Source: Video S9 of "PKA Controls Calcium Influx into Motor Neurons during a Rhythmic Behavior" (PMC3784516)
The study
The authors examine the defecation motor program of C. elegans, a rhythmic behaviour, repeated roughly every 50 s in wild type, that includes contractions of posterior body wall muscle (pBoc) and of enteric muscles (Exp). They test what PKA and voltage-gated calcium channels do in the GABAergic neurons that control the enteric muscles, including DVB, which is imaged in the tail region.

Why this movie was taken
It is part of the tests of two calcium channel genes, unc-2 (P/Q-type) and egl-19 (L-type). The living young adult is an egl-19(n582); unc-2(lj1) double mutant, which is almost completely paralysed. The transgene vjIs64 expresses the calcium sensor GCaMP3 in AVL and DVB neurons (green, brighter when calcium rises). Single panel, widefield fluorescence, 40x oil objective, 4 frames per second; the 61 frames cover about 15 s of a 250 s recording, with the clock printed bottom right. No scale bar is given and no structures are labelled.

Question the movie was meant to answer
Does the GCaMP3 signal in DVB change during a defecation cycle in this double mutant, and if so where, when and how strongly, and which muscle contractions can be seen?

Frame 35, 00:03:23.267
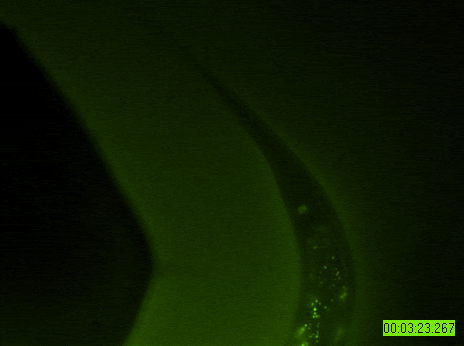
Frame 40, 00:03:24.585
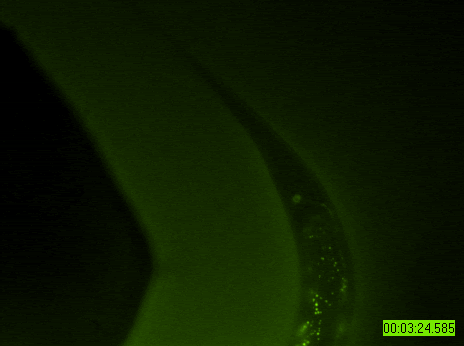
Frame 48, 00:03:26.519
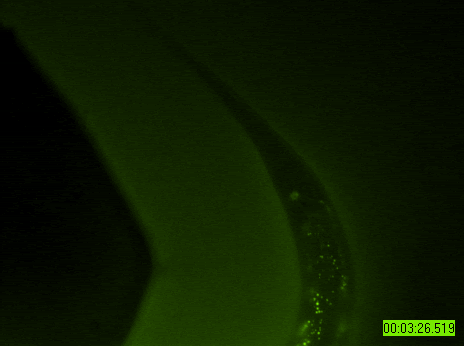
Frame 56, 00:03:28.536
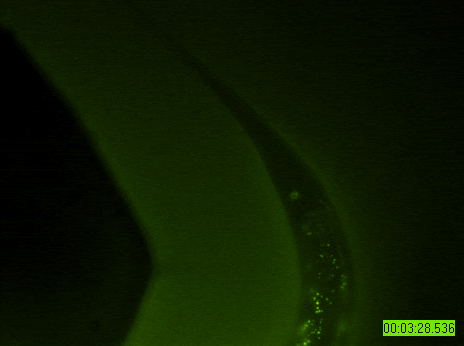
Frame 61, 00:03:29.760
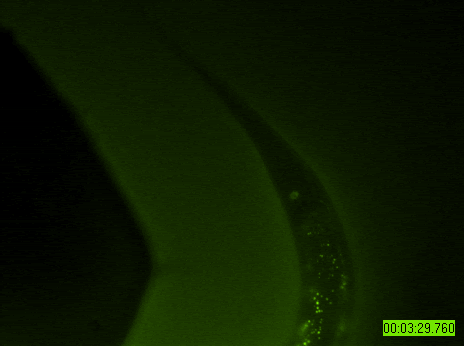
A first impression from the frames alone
DVB gives an on-time but small, slow, graded calcium response instead of an abrupt spike. Seen: the process is invisible at rest and during contraction. It appears faintly near frame 37, about 5.5 s after the probable pBoc starts, climbs over about 1.7 s to a peak near frames 43-44, then fades over several seconds while the tail lies still. Known: the wild-type control in this study lights within about one frame at a similar delay. Inference: the gut signal probably reaches DVB, but residual EGL-19 or another calcium source supports only a non-regenerative rise. The onset overlaps the end of relaxation, so refocusing could distort the start time and rise shape. It does not explain the later fading without movement.

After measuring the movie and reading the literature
Weak, slow calcium rise in a mutant neuron
In one cycle of one worm with two faulty calcium channel genes, the nerve fibre that normally flashes just before the gut is emptied brightens gradually over about one to two seconds and no expulsion follows; the authors already describe this clip as a weak calcium spike without expulsion.

DVB normally fires a calcium spike a few seconds after the posterior body contraction, and expulsion follows. The first reader saw its process brighten slowly in this double mutant. In the one responding double-mutant cycle available, that is what the pixels show; the proposed cause was not tested.

The tail contracts from frame 16 and is nearly back by frame 41. The process emerges at frames 36-37, climbs every frame to frame 44 and falls to about half by frame 50. The rise takes about 2 s on this measure but about 1.2 s on a cruder one, which also has the signal back at baseline by frame 54. So the gradual rise stands and the long tail does not. Focus cannot explain most of it: between frames 37-38 and 43-44 the process goes from 13.5 to 23.4 while soma and granules hardly change, and the fade occurs with the tail still. Refocusing may still shape the first frames, and a nearby null region moves by 2-3 levels. 'Small' is unsafe too, because exposure was set per worm and the resting process is nearly invisible.

Other movies split. Wild type (1 of 1) and the double mutant with active PKA (1 of 1) step up within two frames; both unc-2 cycles ramp over four to five. One unc-2 cycle that ramps still has expulsion, so a slow rise need not mean failure. The double mutant is no slower than unc-2 alone. The active-PKA movie shows that these two mutations do not always prevent an abrupt rise. The second double-mutant movie shows no visible response, by eye only. A claim that only a non-regenerative rise is possible would need voltage or faster imaging over many cycles, which this material lacks.

The paper has the finding. Its caption calls this movie a weak calcium spike without expulsion, and Figure 7 makes such cycles the commonest in this genotype, with duration near 2.6 s and amplitude near 1.0. The text says UNC-2 sets transient size and further channels contribute. A 2022 study, the nearest other paper I opened, records all-or-none action potentials in wild-type DVB; in its partner AVL, unc-2 loss makes the upstroke shallower and the double mutant never gives complete ones. A shallow DVB rise fits that.

Only the rise time is left as new, on one cycle. I put channel loss as its cause at about 50%. Weak PKA drive, variation between animals and partial refocusing remain. I score it low: the core result is published and the kinetics are expected.

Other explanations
Rivals overlap, so the figures do not sum to one.
1. Refocusing: about 5% for the whole event; about 40% for a material contribution to frames 34-40. For: relaxation ends at frame 41, null ROI moves by 2-3 levels. Against: process continues up in frames 40-44 and fades while soma and granules are steady. Decisive test, a calcium-insensitive marker, was not in the experiment.
2. Weak PKA drive or intestinal signal in this cycle rather than channel loss: about 25%. For: S11 with active PKA is abrupt and large; the same genotype can show no response (S10). Against: S11 is another animal with a much brighter neuron; no same-animal comparison.
3. Source of the remaining calcium: reduced EGL-19 (n582 is reduction of function, established knowledge), CCA-1, other channels or stores. Cannot be separated here; the authors argue for additional channels.
4. Graded drive from AVL through gap junctions: about 10%; AVL is out of view.
5. Animal-to-animal variation and low signal: about 25%; one cycle per genotype cannot separate rise times.

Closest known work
PMC3784516 (opened): the same movie and same weak transient without Exp, with amplitude and duration plotted. Left over: rise time only.
PMC9120479 (opened, passages only): nearest other paper. Wild-type DVB and AVL fire all-or-none calcium action potentials; DVB depolarises gradually, then abruptly above about -20 mV. In AVL, unc-2 loss gives a shallower, smaller spike and egl-19;unc-2 never gives complete action potentials; expulsion is eliminated. Same genes and kind of effect; differs in neuron (AVL) and in voltage rather than process calcium. I saw no DVB double-mutant recording in the passages read.
PMC8157973 (Choi et al. 2021; tried, not in the open collection): known only through PMC9120479, which says INX-1 couples AVL and DVB.

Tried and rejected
First soma tracker drifted onto the background; replaced. S7 and S8 trackers partly locked onto a granule; S7 was retracked but remains weak, and pre-relaxation values in S1, S7 and S8 include granules and were ignored. Refocus as the whole cause rejected by steady soma and granules. dF/F0 of 3.8 not used as an amplitude. The long tail is not claimed, because the ridge measure does not show it. S10 judged by eye only. Searches 23, 24, 25, 29, 31, 33 and 39 found no paper on DVB calcium rise time in this double mutant.

